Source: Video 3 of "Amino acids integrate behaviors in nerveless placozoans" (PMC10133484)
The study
The authors make time-lapse recordings of Trichoplax adhaerens, a flat, irregularly shaped marine animal without neurons or muscles that glides on ventral cilia. They describe its locomotion and feeding, then test what amino acids and ATP do to them.

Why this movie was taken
It belongs to the baseline description of locomotion, with no drug added. One animal (clonal Grell's strain H1), about 0.5 mm across, crawls in a glass Petri dish of artificial seawater; the related figure says the dish was conditioned, meaning placozoans had crawled on it before. The dish is lit from the sides on a black background, so the animal looks grey-white. There is no fluorescence. The pink line of small circles is the tracked path, added by software. Other small pale specks are not identified. The caption gives 10X magnification and 300X time-lapse; frames are probably 10 s apart (about 40 min in total), but no clock is printed. No scale is stated.

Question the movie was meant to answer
How do the path, speed and direction of a freely crawling animal behave over tens of minutes?

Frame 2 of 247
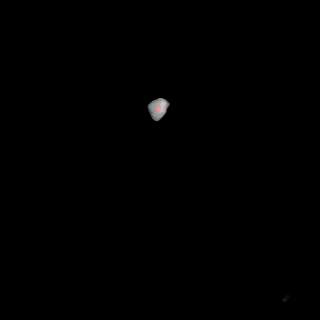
Trichoplax moves as a sheet of cells with no neuron or muscle to direct it, and this animal is at the start of an undrugged crawl. From other work, its body is two epithelia enclosing a layer of branching fiber cells. The lower epithelium carries the beating cilia that push against the glass, along with gland cells that release mucus and peptides and lipophil cells that empty onto algae during feeding. The thin upper epithelium can contract quickly and so reshape the plate. With no fixed head or tail, any edge can lead, and direction depends on how well thousands of cilia agree, probably through mechanical coupling between neighbouring cells and secreted signals. The movie asks how long such agreement lasts: whether the animal holds a course and speed for tens of minutes, or turns, circles and pauses, on glass that may still carry traces of earlier placozoans.

Here the animal is a compact, blunt-cornered plate, about as long as it is wide, with a smooth, unbroken margin and no long extensions, so opposing parts are not visibly pulling it apart. The uneven scatter of side light probably reflects differences in thickness or tilt. Its track has barely begun, so neither heading nor speed can yet be read, and single cilia are not resolved.

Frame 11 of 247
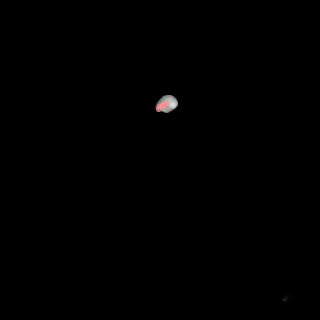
The animal has settled on a heading: its ventral cilia now push the whole plate one way, carrying it about half a body length in probably 90 s. If the body is 0.5 mm across, that is roughly 2 to 3 µm/s. The tracked path is short and nearly straight, and its start now lies at the trailing edge, so the ciliated cells probably share a net direction of thrust. Beating itself is not visible.

The body reshapes as it crawls. The blunt corners were lost at the outset, and the plate has since alternated between elongated along the direction of travel and rounder, ending as a compact oval. Its outline also covers less area than at the start. Mild contraction of the upper epithelium or the fiber cells could do this, as could uneven ciliary traction or a tilted, thickened edge. Forward creep continues through these changes, so reshaping and gliding run together.

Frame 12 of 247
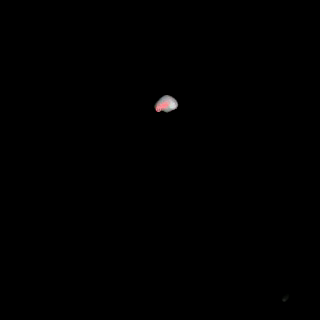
The animal changes shape slightly over this single step, probably 10 s, but makes no clear forward progress. Its foremost margin stays where it was, while the shoulder beside it flattens and the rounded oval becomes more angular, slightly longer toward the rear. The track gains no measurable length. At the earlier pace the body should have moved only about a twentieth of its length, so one step cannot separate a brief stall from normal unevenness in gliding.

Reshaping without net travel fits the idea that the plate's outline and its ciliary thrust are partly independent. Cells along one side of the margin may be shortening, or cilia in different regions may briefly pull unequally and stretch the plate between them. The rear margin lies under the tracking marks, so its small extension is uncertain. Nothing yet shows a turn or a lasting pause.

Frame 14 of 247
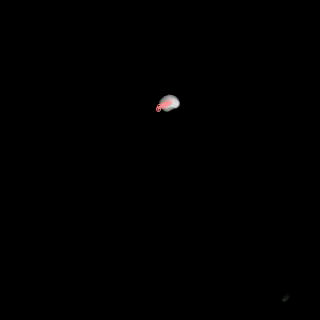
The animal is gliding again on the same heading, so the stall in the last step was probably ordinary unevenness in ciliary drive rather than a pause. Its leading margin advances a little under a tenth of a body length in probably 20 s, about 2 µm/s if the body is 0.5 mm across, close to the earlier pace.

The rear moves further than the front: the tapered trailing part draws in over both steps, leaving the start of the track outside the body and the plate shorter and rounder. The tissue probably stretches while its rear cilia lag or adhere, then recoils or contracts as they let go. Tracking marks still make the exact rear edge uncertain.

By the end, a shallow notch separates the front from one flank, beside a brighter curved band. This could be a local contraction, a fold or a lifted edge; side lighting cannot distinguish them. The heading has not clearly changed.

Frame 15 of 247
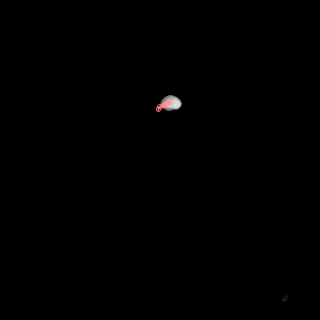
The animal keeps its heading while undoing most of the local deformation from the last step. In probably 10 s the notch becomes much shallower: the flank lobe behind it draws in and the front bulges slightly toward that side. The separate bright band is no longer distinct within a broadly bright front. Such quick reversal suits a brief contraction or a lifted margin settling back onto the glass better than a lasting fold, though side lighting still cannot separate the first two. The ventral cilia on that flank may have lagged and then caught up.

The leading margin advances by nearly a tenth of a body length, and the rear moves up almost as far, so this is mainly whole-plate gliding. That is about twice the recent pace, but the track lengthens less than the margin advances, so reshaping probably accounts for part of the gain. The front is more tapered, but one step does not establish a turn.

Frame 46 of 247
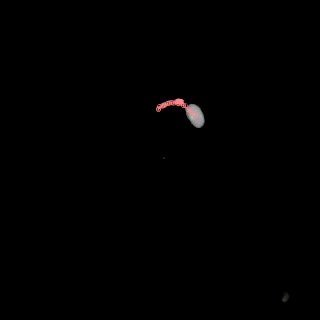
The animal stalls and spreads, then breaks away on a new heading, so its cilia held their shared direction for only a few minutes. It first contracts further, to about three fifths of its starting area, and its advance fades to about a seventh of a body length in probably 3 min while the track points pile up. During this stall its outline widens again by nearly half. In other work, Trichoplax tends to expand as a feeding pause begins, but most cilia then arrest and the outline stops changing (PMC4558020). This margin keeps changing, so weak or divided ciliary thrust fits better than full arrest.

A narrow tip then appears for one frame, well to one side of the old heading. A small drifting particle nears that spot just before and moves off just after, so the tip is probably the particle touching or overlapping the margin, not a lobe that cilia pulled out. Within probably 20 s the body itself stretches toward the same side. It travels most of a body length in probably 50 s, about 8 µm/s if it is 0.5 mm across, having turned by roughly 45–60°. Contact may have set off the turn or merely coincided with it.

Most of the spreading came before the run, so flattening alone does not explain the speed.

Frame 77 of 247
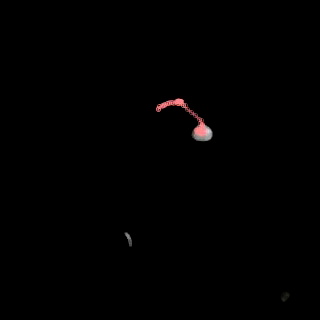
The animal's burst of gliding fades, and it is held in place again, so the shared thrust that followed the turn lasted only a few minutes at most. It covers nearly one body length in probably 100 s, about 4 to 5 µm/s if it is 0.5 mm across, passing through a two-lobed shape and veering further the same way. Travel then nearly ceases for probably 200 s. The body shifts sideways and returns while its track knots up, as expected if cilial regions pull in competing directions.

An unidentified curved body passes during this slowdown. The animal's margin appears drawn into a narrow bridge toward it, suggesting brief adhesion, though overlap could look similar. The visitor arrived from outside and leaves intact, so the animal has not shed a fragment. Deceleration began before the apparent contact, so contact alone cannot explain the stall.

The plate ends shorter, broader across its last heading and brighter along one flank, probably from contraction or local thickening.

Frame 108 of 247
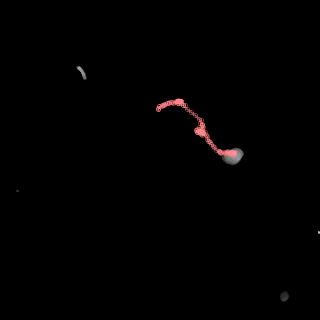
The animal breaks out of its stall, so the cilial regions that had been opposing each other agree on a direction again. Its front advances first while the rear stays by the track knot, drawing the plate into a long, faintly waisted body. The rear then catches up and the plate shortens, as if the leading cilia had stretched the tissue before the trailing part let go. Early travel is about 6 µm/s if the body is 0.5 mm across, then nearer 3 to 4.

About halfway through, the animal turns by roughly 45–50°, opposite to its earlier veering and nearly back to its first heading. That argues against a fixed circling bias. During the turn the margin becomes three-lobed, probably because regions pull in different directions, then rounds up as travel drops to about 2 µm/s. Nothing visibly touches the animal here, so contact does not seem necessary for turning or slowing. Run, reshape and slow is emerging as a repeating pattern, probably generated within the tissue, though residual traces on the glass remain possible.

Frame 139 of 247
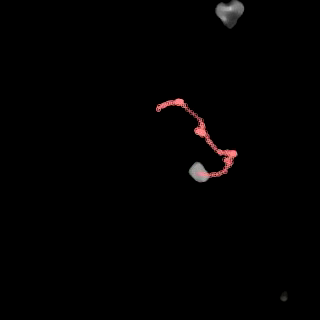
The animal slows, then all but reverses course, so its cilia give up one shared direction and agree on nearly the opposite one. Over probably 150 s it covers about half a body length, about 1 to 2 µm/s on the 0.5 mm estimate, while its margin shifts and the track knots.

It then elongates along a new line, becomes briefly two-lobed and sweeps through a smooth curve at about 5 µm/s, completing a turn of roughly 180°. A former flank or rear edge probably now leads, as a body without fixed polarity allows. The plate ends broad and evenly bright, but it had also spread while stalled before its first run, so spreading need not mean faster gliding.

This third slow–reshape–run cycle strengthens the idea of internally generated bouts. Turns go both ways, but most go this way, so a weak circling bias remains possible. A larger, reshaping body, probably another placozoan, enters several body lengths away; it makes no contact, and slowing preceded its arrival.

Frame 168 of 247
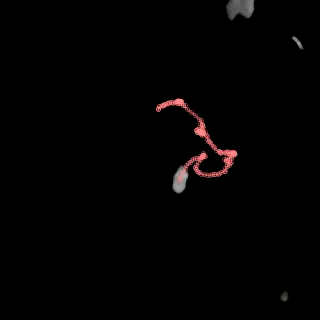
The animal tightens its curve almost into a closed loop, then reverses, so its cilia swap one shared direction for a nearly opposite one within about a minute. It first keeps bending the same way at 4 to 5 µm/s on the 0.5 mm estimate, then nearly stops while it rounds up. A lobe pushes out on the side opposite its last heading, drawing the plate into a long form while the former front lags and becomes the rear.

The run accelerates to about 8 µm/s and curves in the opposite sense to the loop, weakening the idea of a fixed circling bias. The animal runs as a narrow plate nearly twice as long as wide, so a broad front is not needed for speed.

The reversal occurs near its own older path, where secreted residue might act; in other work, gliding Trichoplax leave a mucous trail (PMC6737977). But the body soon recrosses its recent path, arguing against simple trail avoidance. The larger neighbour remains distant, so contact is not the trigger.

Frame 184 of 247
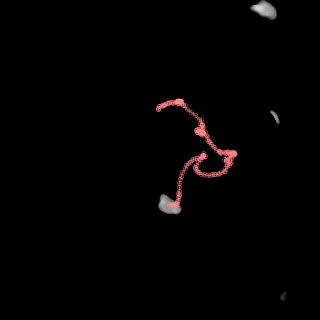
The animal's fast run breaks down into another reorientation, this time without a full stop. On the 0.5 mm estimate it keeps up about 8 to 10 µm/s for the first 30 s or so, then drops to roughly 3 to 4 µm/s and turns nearly 90° within about 2 min.

As it slows, the narrow plate shortens and widens across its heading until its long axis lies along the new course. The front cilia probably lose thrust while those behind still push, letting one flank take the lead. Broadening here goes with slowing.

At the end a lobe extends on the new leading side, another trails, and the margin between them caves in, as if ciliary regions pull apart. Part of the last sideways step is therefore reshaping.

The turn bends in the earlier loop's sense, opposite to the run's curve, so handedness varies. The distant neighbour grows several lobes, then becomes compact; this supports its being a placozoan, but it makes no contact.

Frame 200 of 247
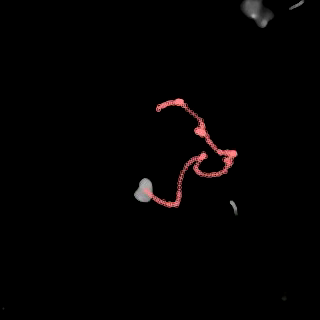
The animal resolves the tug-of-war in its plate without stopping, so its ciliary regions settle on a new shared direction. It first creeps at about 2 µm/s on the 0.5 mm estimate, while the opposing lobes give it a three-cornered outline. The trailing lobe then draws in, probably as its cilia release or fall into line, and the speed rises to about 4 to 5 µm/s. The former flank now leads, and the plate smooths into an oval that travels broadside, across its long axis.

The course keeps bending the same way by roughly 35–45°, making the whole turn from the fast run about 130°. This gradual bend shows that the animal can reorient while gliding as well as by stopping and reversing. By the end a shallow waist forms, with a narrower lobe on one side, perhaps from uneven thrust or local contraction.

The neighbour and a faster-moving curved body stay well clear, so contact does not explain the turn.

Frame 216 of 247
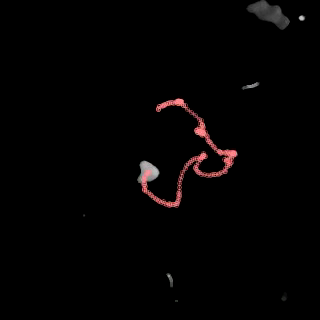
The animal keeps curving the same way rather than holding the direction it had seemed to settle on, so my last note overstated that agreement. It swings by roughly 80–100° more, making the whole turn since the fast run over 200°. On the 0.5 mm estimate it averages about 3 µm/s, slower at the start and again at the end.

The narrower lobe beyond the waist takes the lead, so the animal stops travelling broadside and moves along its long axis. Cilia under that lobe probably pulled ahead of the rest. The front then widens and bends toward the inside of the curve, while a small, dim rear tip lags, perhaps thinned tissue still held by the glass. The resulting three-cornered outline again accompanies slowing, consistent with regions pulling apart.

This long turn revives a possible circling bias, although the opposite turns show it would be weak or temporary. The neighbour and the curved bodies make no contact.

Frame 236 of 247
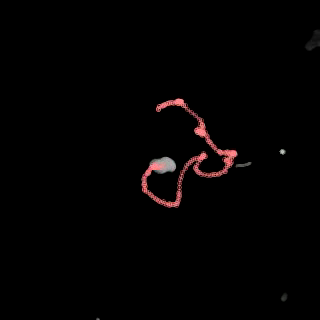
The animal keeps bending in the same sense but loses drive, passing through a near-stall before it creeps off along the new line. The dim rear tip draws in within probably 30 s, fitting stretched tissue that lets go of the glass, and the plate then lengthens along its new course. For roughly a minute its middle hardly advances while the outline shortens and the leading end scatters more light, probably from local contraction or thickening. Ciliary thrust is likely weak or divided here. Travel resumes at about 3 to 4 µm/s on the 0.5 mm estimate, and a narrower, dimmer rear lobe again lags behind a broad front.

The whole turn since the fast run is now near 270°, so the animal nearly closes a second loop and heads for its own earlier path. This strengthens a temporary circling tendency rather than a fixed one. The neighbour moves away to the edge of view without contact, so it cannot explain the slowing by touch.

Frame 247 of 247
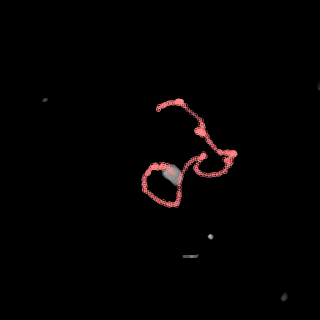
The animal goes through one more stall before its cilia agree again, so the restart in my last note did not hold. The front first falls back by about a fifth of a body length in probably 20 s, then recovers. For roughly the next 50 s the body makes little net progress, while its leading tip scatters more light, probably from local contraction or thickening.

The rear lobe then draws in behind a widening front, as if tethered tissue lets go. Almost all of the final move comes in the very last step: the plate swings about 50° in the same sense and its middle jumps about a third of a body length, nominally 16 µm/s on the 0.5 mm estimate. Drifting particles also jump about three times as far as in the step before, so moving water or a longer gap between frames may exaggerate this, and it does not establish a new run. The animal's edge reaches its older path without visible avoidance.

After probably 40 min the animal is only about three body lengths from its start, despite a path about five times longer. Direction therefore persists for minutes, between stalls and turns of either handedness, mostly with no visible cue.

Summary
Trichoplax glides when cilia of its lower epithelium share a direction of thrust. Without a fixed head, any edge can lead. The cilia are not resolved, so their coordination is inferred from the plate's travel and shape.

Times assume 10 s per frame. The animal crept along one heading for about 3 min while its outline shrank, then stalled and spread again. It broke away at an angle by about 7.5 min, just as a small particle passed its margin. It stalled again around 10–13 min and resumed, turning back near its first heading by 18 min. It slowed, turned about 180° by 23 min, and tightened this into a near-loop. It then reversed into a narrow, fast run around 28 min. From about 30 min it curved through a second near-loop, stalling twice near 37–41 min. At the end it was back at its own older path. Reshaping continued throughout, including during stalls, and area hardly followed speed, so ciliary drive and body shape are probably partly independent.

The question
The movie answers partly. It shows one animal's path clearly, but generality, cause and absolute speed remain open.

The path winds, with two near-loops. By frame 247 the animal lies about three body lengths from its start after roughly fifteen along the track. Speed is intermittent: below 1 µm/s for about 15% of the time, mostly at the track knots, usually 2–5 µm/s, and up to about 10 µm/s in runs (frames 46, 168 and 184). These values assume a 0.5 mm body and 10 s frames; reshaping also shifts the tracked point, and a single large jump in the last step may be exaggerated. Other work gives about 5 µm/s for gliding (PMC10089153). Headings last minutes, then change by gradual bends (frames 184–236) or near-reversals (frames 139 and 168). Most changes have no visible contact. Two apparent contacts differ: a particle touches as the first breakaway begins, while a curved body touches during the second stall (before frame 77) without setting off a run.

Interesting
1. A lobe on the new side often precedes or accompanies a turn (frames 168 and 200–216). Local cilia may gain traction first and recruit the rest mechanically. The narrow tip before frame 46 is not good evidence, because a particle probably overlaps it. I am moderately confident of the pattern, less of the mechanism. High-speed imaging of ciliary beating with tissue-flow tracking could show which changes first, and placing beads at the margin could test contact.

2. The rear repeatedly lags, thins or dims, then draws in (frames 14, 216–236 and 247). Trailing tissue may adhere to the glass until tension or contraction frees it; Trichoplax mucus is known to support adhesion and gliding (PMC6737977). I am fairly confident of the lag, but adhesion here is a guess. Traction-force imaging on soft gels and coatings that alter adhesion could test it.

3. In the first stall the animal spread by nearly half while hardly moving. Feeding pauses also begin with expansion, but most cilia then arrest and the outline stops changing, and pauses are rare without food (PMC4558020). Here the margin kept changing, so I favour divided thrust, with low confidence. Imaging cilia during stalls, on glass with and without residue, could separate these.

4. Most turns share one handedness, with clear exceptions (frames 108 and 168), and the animal recrosses its own trail. This could reflect a temporary ciliary asymmetry rather than a fixed bias or trail avoidance. Confidence is low with one animal. Tracking many clonal animals for hours on clean and conditioned glass, beside a random-turn model, could separate these.

